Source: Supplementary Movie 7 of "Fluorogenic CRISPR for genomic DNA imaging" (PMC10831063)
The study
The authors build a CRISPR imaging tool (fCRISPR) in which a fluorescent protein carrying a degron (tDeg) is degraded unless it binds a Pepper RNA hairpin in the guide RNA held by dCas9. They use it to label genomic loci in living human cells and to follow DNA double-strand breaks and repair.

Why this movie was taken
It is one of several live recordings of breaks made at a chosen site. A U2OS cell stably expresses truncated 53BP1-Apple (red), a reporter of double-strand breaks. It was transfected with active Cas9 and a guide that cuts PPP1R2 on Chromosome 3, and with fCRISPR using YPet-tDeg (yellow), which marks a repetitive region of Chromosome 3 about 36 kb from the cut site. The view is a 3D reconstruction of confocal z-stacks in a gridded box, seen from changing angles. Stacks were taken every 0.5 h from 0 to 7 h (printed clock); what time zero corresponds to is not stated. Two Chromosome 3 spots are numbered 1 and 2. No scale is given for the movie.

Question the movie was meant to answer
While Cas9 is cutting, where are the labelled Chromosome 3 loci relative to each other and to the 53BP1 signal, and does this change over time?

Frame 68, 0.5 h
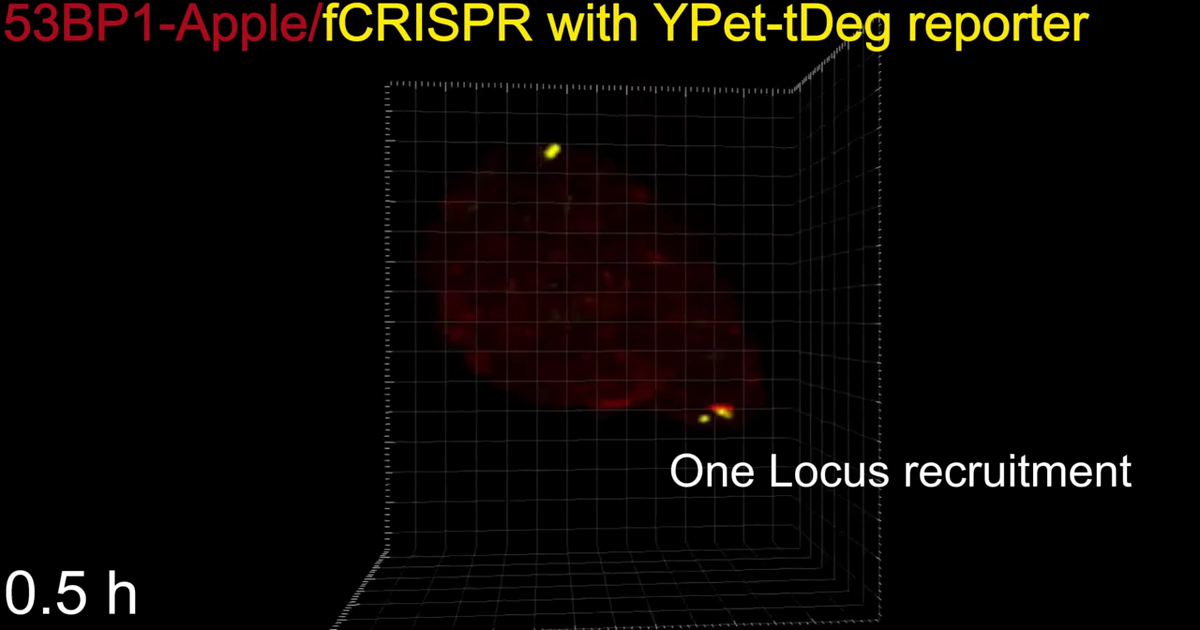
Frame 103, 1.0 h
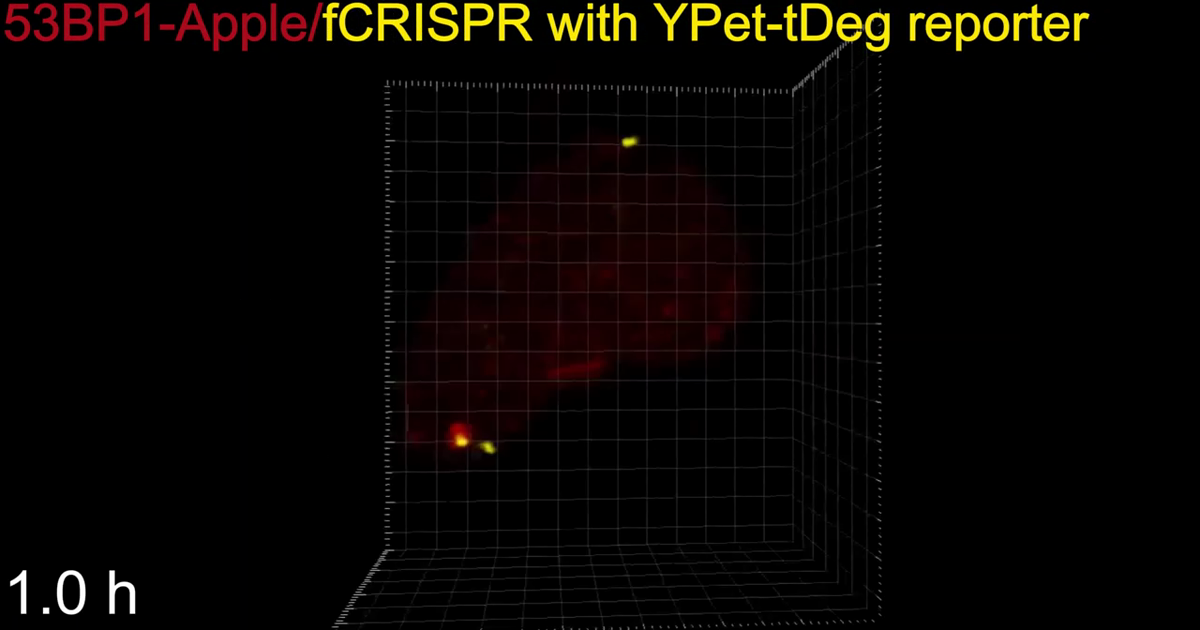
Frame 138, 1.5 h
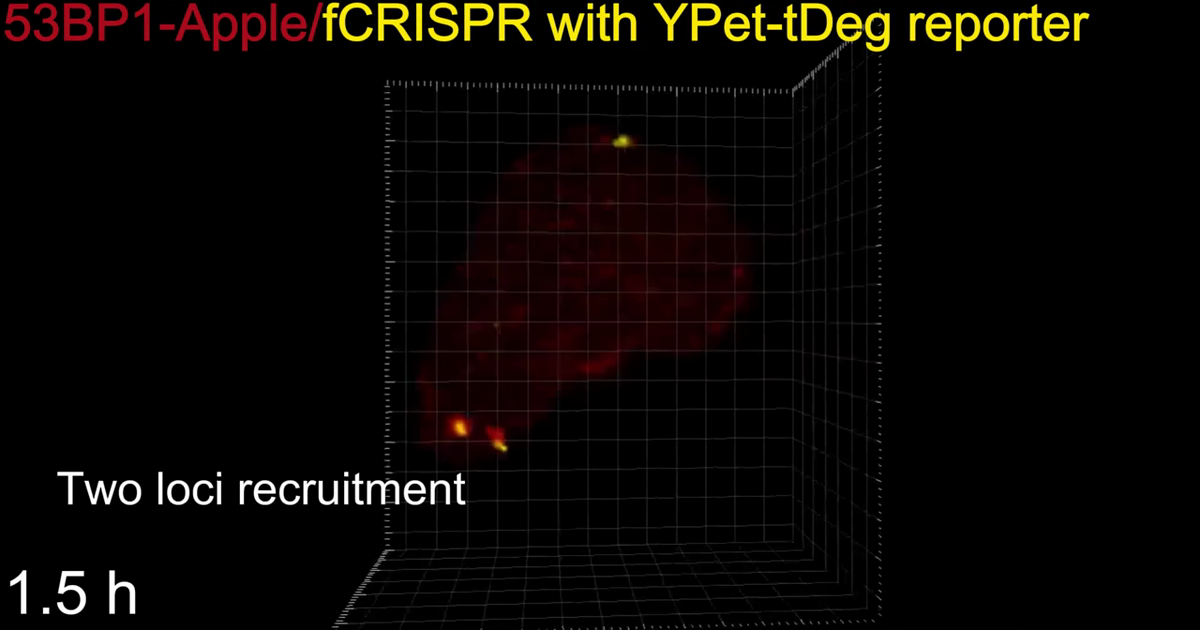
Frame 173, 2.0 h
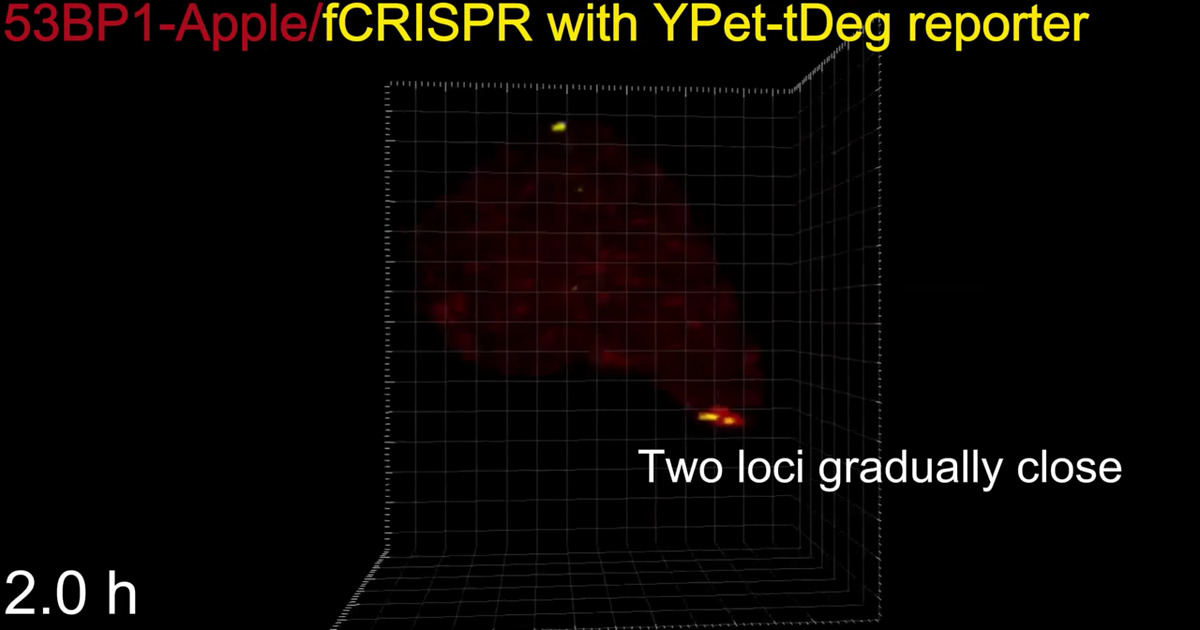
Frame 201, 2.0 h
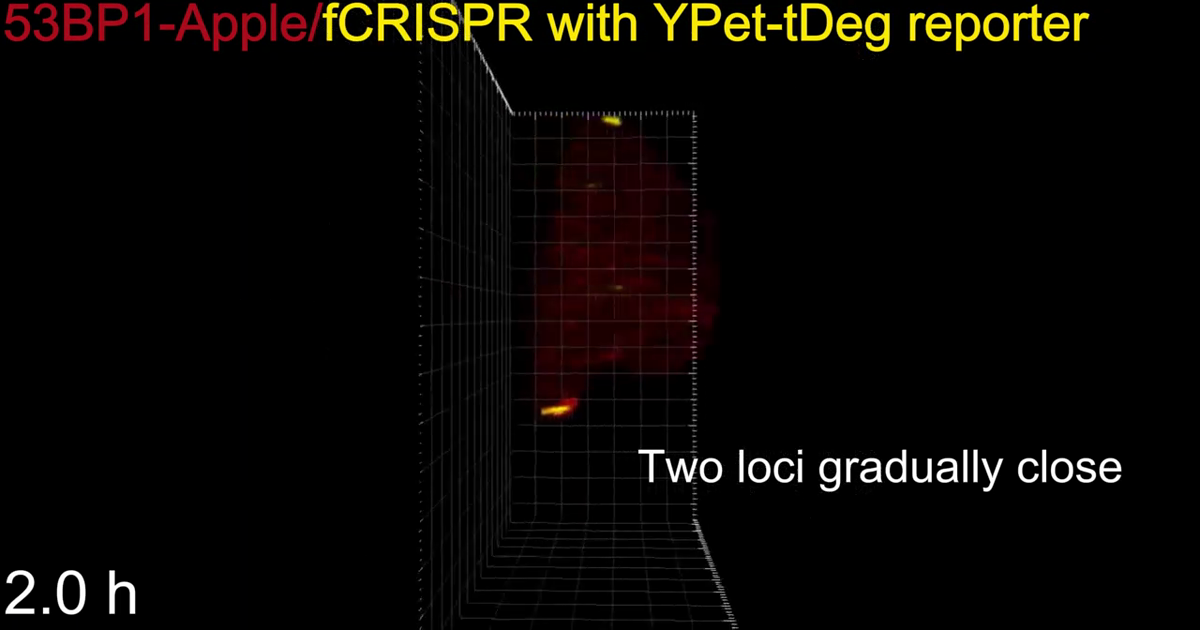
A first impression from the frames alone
Break responses start an hour apart at two copies but fade and return together. Seen: 53BP1-Apple appears on one copy at 0.5 h and on its neighbour by 1.5 h. After the domains merge (2.0-2.5 h), the signal at both copies drops at 3.0 h, is a remnant at 3.5-4.0 h, and is strong again at 5.0 h. Inference: independent cutting fits the staggered start, but independent repair and recutting would not obviously give a shared dip and return. A shared domain may pool 53BP1 or modified chromatin, so that the copies gain and lose it as one unit. Alternatively, a single break may drive the signal at that time. Recutting after accurate repair explains the return only if timing happened to match or one copy dominates. The stack at 4.5 h is not shown, so the return could be earlier or stepwise.

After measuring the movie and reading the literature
Shared repair signal shrinks, then regrows
In one cell, two neighbouring copies of a chromosome cut by Cas9 gain a DNA-repair signal up to an hour apart; the signals then join into what looks like one body that shrinks and grows back, so the movie cannot tell whether each copy fades and returns on its own.

This rests on one dip, in one pair of chromosome copies, in one cell. The test the claim needs, a separate 53BP1 trace for each copy, cannot be made: the red is not resolved into two after 1.5 h and raw stacks are unavailable.

Cas9 can cut each Chromosome 3 copy separately, and the truncated 53BP1 reporter gathers at breaks. The staggered start is seen: at 0.5 and 1.0 h red surrounds one mark and is nearly absent from its neighbour; at 1.5 h both are positive as two peaks.

The fall and return are also seen in front views. Pure red around the pair is 24,118 at 2.0 h, 6,146 at 3.0 h, 1,095 at 3.5 h, 5,236 at 4.0 h and 25,266 at 5.0 h. The fold change depends on threshold (7.9 or 22 from 2.0 to 3.5 h). Averaged over rotation angles the minimum is 4.0 h and 2.5 h is no higher than 3.0 h, so the time course is only approximate. Nucleoplasmic red and YPet do not dip and the third copy shows no focus, so bleaching or lost focus is unlikely; unknown contrast remains a caveat.

'Both copies fade and return together' is not established. From 2.0 h the red is essentially one body, although two weak peaks show at 3.5 h. It often leans to one mark, and at 6-7 h lies between them. Supplementary Fig. 18a agrees: one focus, small at 3.0-3.5 h and larger from 5 h. One unresolved focus gives both loci the same trace whatever the biology. Some 53BP1 remains at 3.5 h, near the paper's closest approach, so compaction is possible.

In Movie 6 (one cell), separate copies cycle out of step (r = -0.20, 12 stacks, not distinguishable from zero). My traces put both low at 2.0-3.0 h, but the paper's plot keeps one near 0.4 at 2.0-2.5 h, so chance coincidence is weaker than those traces suggest.

The paper reports recruitment in sequence, fusion and 53BP1 between the separated loci. It plots distance, not 53BP1, for this cell. Repeated cutting and homolog contact after breaks are known. What remains new is small: an unremarked shrinkage and regrowth of one fused focus. Partial repair and recutting is my guess at cause, untested; true coupling I put at about 8%.

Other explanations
The percentages overlap and do not sum to 100.
1. One break dominates the signal (about 25%). For: red leans to the second mark at 2.0, 3.0, 3.5 and 5.0 h. Against: centred at 2.5, 4, 6 and 7 h. Untested per copy.
2. Compaction or remodelling without loss of the break (about 25%). For: at 3.5 h the focus in Fig. 18a is small but bright; core R minus G is 42 against 49-55 at 2.0-2.5 h; the paper's distance minimum, about 0.5 um, is at 3.5 h. Against: near-peak red halves, and the rotation average puts the minimum at 4.0 h, after the closest approach.
3. Independent cycles that coincide by chance (about 15%). For: in Movie 6 my rendered traces put both separate copies below 25% of maximum at 2.0-3.0 h. Against: the paper's own plot, Supplementary Fig. 17c, shows one locus still near 0.4 at 2.0-2.5 h (by eye), so only about 3.0 h is a shared low there; and it does not explain red lying between the marks.
4. True coupling: pooled 53BP1 or modified chromatin gained and lost as a unit (about 8%). For: a shared body, and separate copies out of step in 1 cell. Against: no per-copy readout, 1 pair only.
5. Display, focus or bleaching (about 8%). For: unknown contrast, 2.5 h plainly brighter. Against: nucleoplasm and YPet do not dip at 3.0-4.0 h, and bleaching cannot regrow.

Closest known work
Nearest paper opened: PMC10831063 (the source). Same: this cell, staggered recruitment, fusion, 53BP1 between the loci, and repeated 53BP1 cycles at separate copies in another cell. Left as new: only the unremarked shrinkage and regrowth of the fused signal in 1 cell.
PMC12664897 (passages read): 53BP1 stays detectable at a Cas9-cut site for 48 h, ascribed to repeated, asynchronous cutting. Differs: no merged pair followed in the passages read.
PMC5862602 (passages read): contact between homologous chromosomes at endonuclease breaks in G0/G1 human cells rises from 2.6% to 7.7%. Differs: no 53BP1 intensity over time in the passages read.
PMC11895233 (passages read): live approach of broken Chr 3 and Chr 13 repeats with a homologous donor. Differs: no 53BP1 dip in the passages read.
Wang et al. 2019 Science (CRISPR LiveFISH): not found in the searchable set, not opened. The source says it saw repeated cutting and repair and two-locus interaction, so it could already show this.
PMC5855741, PMC12461648: abstracts only; live 53BP1 focus dynamics and shape changes.

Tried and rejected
First segmentation was swamped by grid lines and discarded. Per-mark integrals after 2.0 h were rejected as a test of synchrony because the regions overlap. Rotation averages were set aside for amplitude because red is hidden behind yellow; they confirm low red at 3.5-4.0 h but disagree on the minimum and on 2.5 h. Display change and bleaching as sole cause were tested and not supported. Movie 6 as proof that a shared low is common was weakened by Supplementary Fig. 17c. Nine literature searches, limited to open titles and abstracts, found no report of a synchronous dip at merged cut loci; that is weak evidence of absence.

